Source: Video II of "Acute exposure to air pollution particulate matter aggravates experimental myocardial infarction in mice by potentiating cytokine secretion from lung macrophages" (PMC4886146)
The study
The authors give mice an air-pollution particle surrogate, Residual Oil Fly Ash (ROFA), by intranasal instillation, and test whether and how it affects inflammation and experimental myocardial infarction.

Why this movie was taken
It belongs to a set of three intravital microscopy movies of mesenteric veins in living, anaesthetised male C57BL/6J mice without infarction. The three treatments were intranasal saline (control), intranasal ROFA (1 mg/kg), and intraperitoneal TNF-α (200 ng, positive control). From the file order this is probably the ROFA mouse, but no label confirms it. Imaging was 3 h after treatment. Leukocytes were labelled by retro-orbital injection of rhodamine, shown in greyscale (bright = rhodamine fluorescence). A loop of ileum was exteriorised to expose the veins. The authors count as rolling those leukocytes moving slower than erythrocytes, and as adherent those stationary for at least 30 s. Single panel, 50 frames; frame interval and scale are not given.

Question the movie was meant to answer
How do labelled leukocytes behave in the mesenteric vein after this treatment: how many roll, how fast, and do any stay attached?

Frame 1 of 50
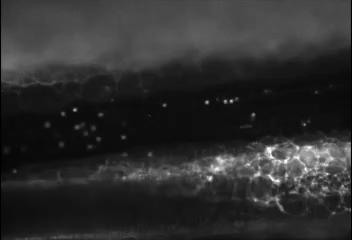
A mesenteric vein crosses the field as a broad dark channel, bordered by fat whose large round adipocytes are outlined by fluorescent rims and the thin tissue between them. The dark band on the far side of this fat is probably a companion vessel, perhaps the artery. Rhodamine dyes of the type usually used here collect in mitochondria, so leukocytes shine while erythrocytes, which lack mitochondria, leave the blood dark.

In other venules, endothelial P- and E-selectin catch passing leukocytes through short-lived bonds, so the cells roll; chemokines then activate leukocyte integrins, which bind ICAM-1 and VCAM-1 and arrest the cell. Inflammatory signals such as TNF-α raise these endothelial molecules within hours. The experiment asks whether the treatment, probably particles deposited in the airways, has activated endothelium as far away as the gut by 3 h.

At this moment roughly two dozen leukocytes lie within or over the vein, some in a loose group and a few in a short row. Most are compact and round, so they moved little during the exposure and are probably interacting with the wall. One faint streak along the vessel axis, two to three cell diameters long, is a faster leukocyte; a freely carried cell would probably smear much farther, so it may be skipping along the wall. A single frame cannot separate rolling from firm adhesion; that needs their displacement over time.

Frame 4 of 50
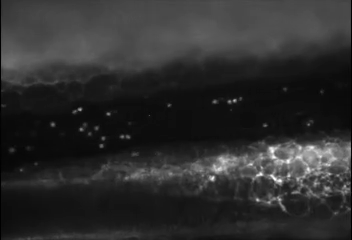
The leukocytes are mostly rolling along the vein in the same direction, with the row and the loose group moving together, while their bonds to the wall form and break. The tissue itself shifts slightly the same way, as the fat shows, so true progress is smaller than it looks: the slow cells gain about half a cell diameter or less, and a few are nearly still. The interval is too short to call any of them adherent.

Two of these nearly still cells matter most. A dim leukocyte in the loose group and a faint one beside the adipocytes shift only with the tissue, while a brighter cell touching the faint one creeps on by less than half a diameter. The flow is therefore acting there, and the faint cell is held more firmly than its neighbour.

Near the fat, two cells trade states. One creeps, then stretches into a streak and is gone or only a faint smear, as if it broke free. Another arrives as a streak, slows and rounds up, probably captured or recaptured. Another fast cell seems to stall behind a slow one in the loose group.

Such stop-and-go motion fits selectin bonds that release under shear, although hydrodynamic contact could also slow cells.

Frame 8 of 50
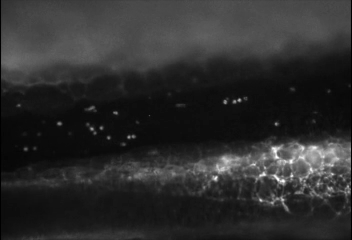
The leukocytes keep rolling downstream, now at clearly different speeds. Measured against the slightly drifting fat, most gain about half to one cell diameter, the newly captured cell beside the adipocytes about two, and one on the near side of the loose group about four. Inside that group a cell rolls past a dimmer neighbour that still does not move relative to the tissue. This neighbour is one candidate for arrest, but far too briefly followed to count as adherent.

The second candidate is the faint leukocyte farther downstream beside the adipocytes. The brighter cell that touched it disappears within one frame, probably torn free and carried out of view, while the faint cell stays where it was. Since both met the same flow at the same spot, the one that stayed probably holds more or stronger bonds.

In the row, the trailing leukocyte closes on those ahead, then nearly matches their pace. Elsewhere bonding stays reversible: a pair far upstream of the row and a solitary cell stretch into streaks at the end, as if their tethers were giving way. A compact roller at the fat-side wall also blurs into a smear, probably slipping or leaving focus.

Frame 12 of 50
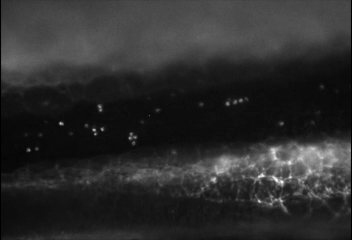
The leukocytes alternate between slow rolling and sudden skips, as expected when too few selectin bonds load at once and the cell slips until new ones form. One member of the loose group barely moves, then probably leaps about five cell diameters in a single frame and stops against the pair just downstream. Another rolls in, so the pair becomes a cluster of four. The lone cell downstream of the loose group creeps, then vanishes as a compact cell appears eight or nine diameters ahead, probably the same cell, released and recaptured, though a new arrival is possible.

The cells that had begun to streak show how such skips end. The upstream pair round up and creep on after gaining about two diameters; the solitary cell travels about five, blurred at first, then becomes compact. Bonds that gave way were therefore probably replaced within a few frames.

The tissue now drifts slightly upstream, so true rolling is a little faster than it looks. The dim cell in the loose group and the faint cell beside the adipocytes both shift exactly with the fat, strengthening them as candidates for arrest, but 30 s of immobility cannot be confirmed without a time scale.

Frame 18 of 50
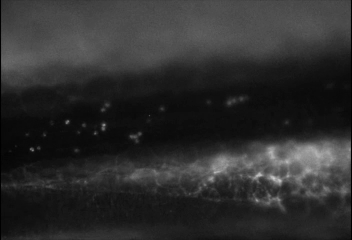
Most leukocytes remain in slow, bond-limited rolling. Measured against the fat, which drifts slightly further upstream, the row gains about one cell diameter or less, while the solitary cells gain about two.

In the loose group, one leukocyte catches the cell ahead and then keeps its pace, so the two now roll as a pair. It probably slows by contact, by sheltering from flow, or by leukocyte-to-leukocyte bonding, which is known from other venules. Proximity does not lock cells together, though: in the pair upstream of the row, one cell outpaces the other, and the cluster of four rearranges.

A new leukocyte arrives near the fat-side wall as a streak, then rounds up, probably newly captured. The dim cell in the loose group still shifts only with the tissue. The faint cell beside the adipocytes also keeps its place, although focus softens there and nearly hides it; such dimming does not show detachment. These two remain the only arrest candidates, and no wider arrest is evident.

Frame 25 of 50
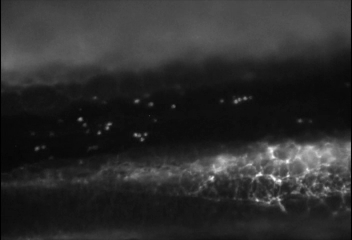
Most leukocytes still roll on reversible bonds, while two stay held in the tissue frame. The fat hardly shifts, so displacements can be read almost directly: the row and the cluster of four gain about half to a little over one cell diameter, while solitary cells gain two to three. Downstream, beside the adipocytes, the faint leukocyte stays fixed as it has from the start, while a brighter one behind it rolls nearly three diameters and closes more than half of the gap. The dim cell in the loose group also stays put as another leukocyte rolls up to it. Since nearby cells keep moving, the flow persists and these two are probably held by stronger bonds, perhaps integrins, though 30 s remains unproven. A labelled cell just outside the lumen would look the same.

Upstream of the row, the leading cell of the pair skips about four diameters and resumes creeping; its partner later makes a longer leap, probably passing it. Near the fat-side wall, a rolling cell streaks at the end, probably slipping. Focus sharpens, so brighter or newly visible cells need not be new captures.

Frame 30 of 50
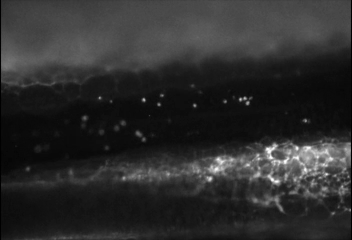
Leukocytes that share the wall hold on unequally, and the row shows it best. One cell rolls about three diameters, skirting and passing two neighbours that gain half a diameter or less against the fat. The flow clearly persists, so those slow members probably carry more bonds; neither contact nor crowding forces a common speed.

Downstream beside the adipocytes, the faint leukocyte still moves only with the tissue. The brighter cell catches up until they touch, which strengthens this arrest candidate. The dim cell in the loose group blurs as focus leaves that area, yet it too remains at the same place in the tissue.

Slipping is again brief: the lone cell ahead of the upstream pair creeps, streaks about four diameters and promptly slows. The cell streaking near the fat-side wall rounds up and creeps on, so it had not detached for good. The loose group's paired cells separate as the leader skips ahead. At the end, the leading member of the cluster of four is replaced by a smear just downstream, probably a new slip. Rolling dominates, and no wave of arrest appears.

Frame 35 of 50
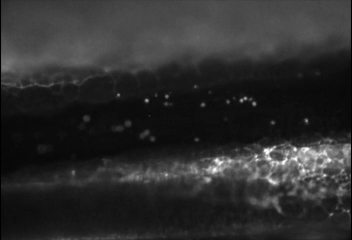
The leukocytes still roll on reversible bonds, but where one meets another its progress can almost stop. Beside the adipocytes, the brighter cell that had been closing on the faint arrest candidate gains only about half a diameter and now overlaps it, while the faint cell stays fixed to the fat. Contact with a held cell, or a locally more adhesive patch of endothelium, could explain the stall. In the loose group, another leukocyte creeps, then probably skips about two diameters at the end and comes to rest against the next cell.

Contact is not decisive, since in the row one cell advances nearly two diameters past a dim neighbour that barely moves. Farther upstream, a cell alternates near-stops with skips of up to two diameters.

Two compact cells appear downstream of the loose group, one first as a faint shape, then creep slowly. They arrive just as two others vanish about twenty diameters behind, the slipped leader of the cluster of four and the roller near the fat-side wall, so they are probably these cells recaptured after a long flight, though new captures are possible. The loose group's dim arrest candidate is blurred but still lies at the same place in the tissue, and arrest has not spread.

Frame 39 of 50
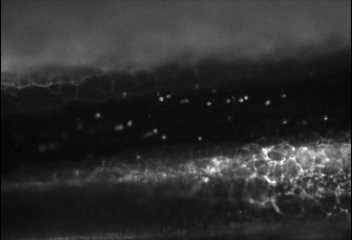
The leukocyte that had stalled beside the adipocytes is released, while the faint one it overlapped stays held. The bright cell pulls away, streaks and slows about four diameters downstream; the faint cell shifts only with the fat, which drifts slightly upstream. The earlier stall was therefore temporary, and neither contact nor that patch of endothelium was enough to hold both cells. This strengthens the faint cell as the arrest candidate, probably held by more or stronger bonds, though 30 s remains unproven.

The row shows the same inequality. Several members barely move, while its leading cell hesitates, then skips about three diameters and rounds up. Another compact cell farther ahead is probably a dim row member that slipped, though it could be a new arrival. Upstream of the row, a leukocyte leaps about three diameters and nearly stops beside a slow neighbour.

Near the fat-side wall, a leukocyte appears as a streak, slows and becomes compact, probably captured or recaptured. Slow rolling with brief slips still predominates.

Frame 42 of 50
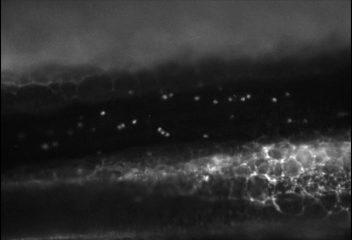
The leukocytes keep rolling on reversible bonds, and three of them now bunch into a touching chain. In the loose group, the streaked cell rounds up, probably passes its neighbour and comes to lie behind the leader; all three then hardly move. Contact, shared shelter from flow or leukocyte-to-leukocyte bonding could slow them, but earlier pairs separated, so this is not yet arrest.

Beside the adipocytes, the cell released earlier creeps on, then stretches into a streak nearly four diameters farther downstream, probably slipping again. The faint cell it left behind still shifts only with the fat, while another leukocyte gains about one diameter toward it, showing that flow persists there. As focus clears, the dim cell upstream in the loose group reappears at the tissue position it has held from the start, so it is almost certainly the original arrest candidate, passed by one roller after another without being carried along.

Upstream of the row, the formerly streaked cell gains nearly three diameters as a compact roller, whereas three row cells ahead gain about a third. Rolling still dominates.

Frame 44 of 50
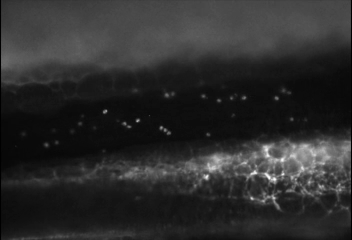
Leukocytes remain on reversible bonds, and the row now shows the full slip cycle. The front cell of a close pair dims and leaves a faint streak ahead. At the end a slightly blurred cell sits roughly eight diameters downstream, close behind a slow neighbour. It is probably the same cell, released and recaptured, though a new arrival is possible. Its former partner hardly moves against the fat, so the leap reflects lost bonds in one cell rather than a surge of flow.

In the loose group, the rear member of a touching pair probably gains about two diameters, passing the other to lie about one diameter ahead. The chain of three creeps on together by about half a diameter, so it is slowed but not arrested.

Beside the adipocytes, the faint leukocyte stays fixed to the tissue, while the one behind gains about half a diameter. The dim cell in the loose group also holds its place. The cell that had slipped beyond the faint one is no longer visible, probably carried out of view. Firm adhesion remains limited to these two candidates.

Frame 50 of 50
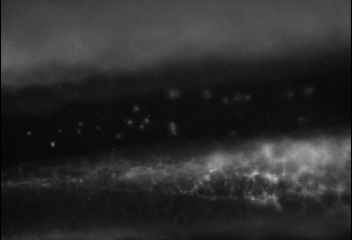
The leukocytes end the movie as they began, rolling slowly on reversible bonds with brief slips. The lone bright cell upstream of the touching pair creeps for most of the interval, then probably leaps about six diameters at the end. Another, from a pair far upstream, probably flies about ten diameters within one frame and rounds up. A leukocyte near the fat blurs into a streak, then slows about five diameters downstream, and a cell ahead of the row makes a similar jump. Each resumes slow motion, as if new bonds re-formed.

The touching pair separates, and the chain of three folds across the flow as its rear cells catch up, so contact still does not lock cells together.

Two leukocytes never joined this traffic. The dim cell in the loose group is still at its tissue position in the last frame, and the faint one beside the adipocytes until defocus hides it at the very end. Both held for essentially the whole movie, which would satisfy the 30 s rule if frames are at least about 0.6 s apart. A labelled cell just outside the lumen remains possible.

Many rollers and two held cells fit endothelium that captures leukocytes, probably through selectins, with little arrest. Surgical exposure alone triggers P-selectin rolling in mouse cremaster venules (PMC4396399), so attributing this to ROFA depends on the saline control.

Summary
Circulating leukocytes form short-lived bonds with the vein's endothelium, probably through selectins, and roll slowly when bonds form and break in turn. With no stated interval, time is given in frames. From frame 1, about two dozen compact leukocytes lie in or over the vein; by frame 4 most clearly roll in one direction. They progress unequally throughout, at a median of about one fifth of a cell diameter per frame, with sudden skips followed by renewed slow rolling, as if bonds failed and re-formed. A cluster assembles by frame 12 and later rearranges. Two leukocytes do not roll: a dim one in the loose group (frames 1–50) and a faint one beside the adipocytes (frames 1–49) shift only with the tissue. Brighter cells that touch the faint one come and go: one leaves after frame 5, another stalls against it by frame 35 and is released by frame 39. Three cells form a chain by frame 42, which folds by frame 50. Slow, reversible rolling persists to the end, with no spread of arrest.

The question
The movie answers the question largely. About 20 to 30 leukocytes are visible in the vein at a time, and nearly all of them roll. Speeds are only relative: the middle half of cell steps lies between about 0.1 and 0.3 diameters per frame, while skips cover two to ten diameters, sometimes within one frame. Erythrocytes are not visible, so the rolling criterion cannot be applied directly. Two cells stay attached for essentially the whole movie; they meet the 30 s rule if frames are at least about 0.6 s apart, unless they lie outside the lumen.

The set's other two vein movies give a comparison. In the first file, probably saline, only one to three compact cells are visible at a time, one of them fixed near the edge of view. In the third, probably TNF-α, roughly 130 to 150 crowd the vein. This movie lies between, which fits the assumed order of treatments and a ROFA effect on leukocyte capture rather than on arrest. It is still one vein per treatment, with no labels or flow measurements. In rats, airway-instilled ROFA raised leukocyte rolling and adhesion in muscle venules 24 h later (PMC1392236), so a remote effect is plausible.

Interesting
First, neighbouring leukocytes hold on very differently: rollers pass the two fixed cells, and in frames 25–30 one row member passes two nearly stationary ones. I am confident of the difference, not its cause. Bond number, integrin activation or leukocyte type could explain it. Subset markers with selectin or integrin blockade would test this.

Second, the row persists because cells slow where it lies. Along this path they roll about a tenth of a diameter per frame in the row, against a third to over half just upstream; a solitary cell that arrives quickly between frames 8 and 25 then nearly stops there. Two bright members creep through it from frame 1 to beyond frame 42. An endothelial patch richer in adhesion molecules, or with lower shear, could do this. I am fairly sure of the slowing and unsure of the cause. Selectin immunolabelling and flow mapping would help.

Third, leukocytes bunch and separate: the cluster by frame 12, the stall by frame 35, the chain in frames 42–50. The contacts are fairly clear; leukocyte-to-leukocyte capture is only a guess, with sheltering from flow or crowding as alternatives. Blocking PSGL-1 or L-selectin, with flow measured by tracers, could separate these.

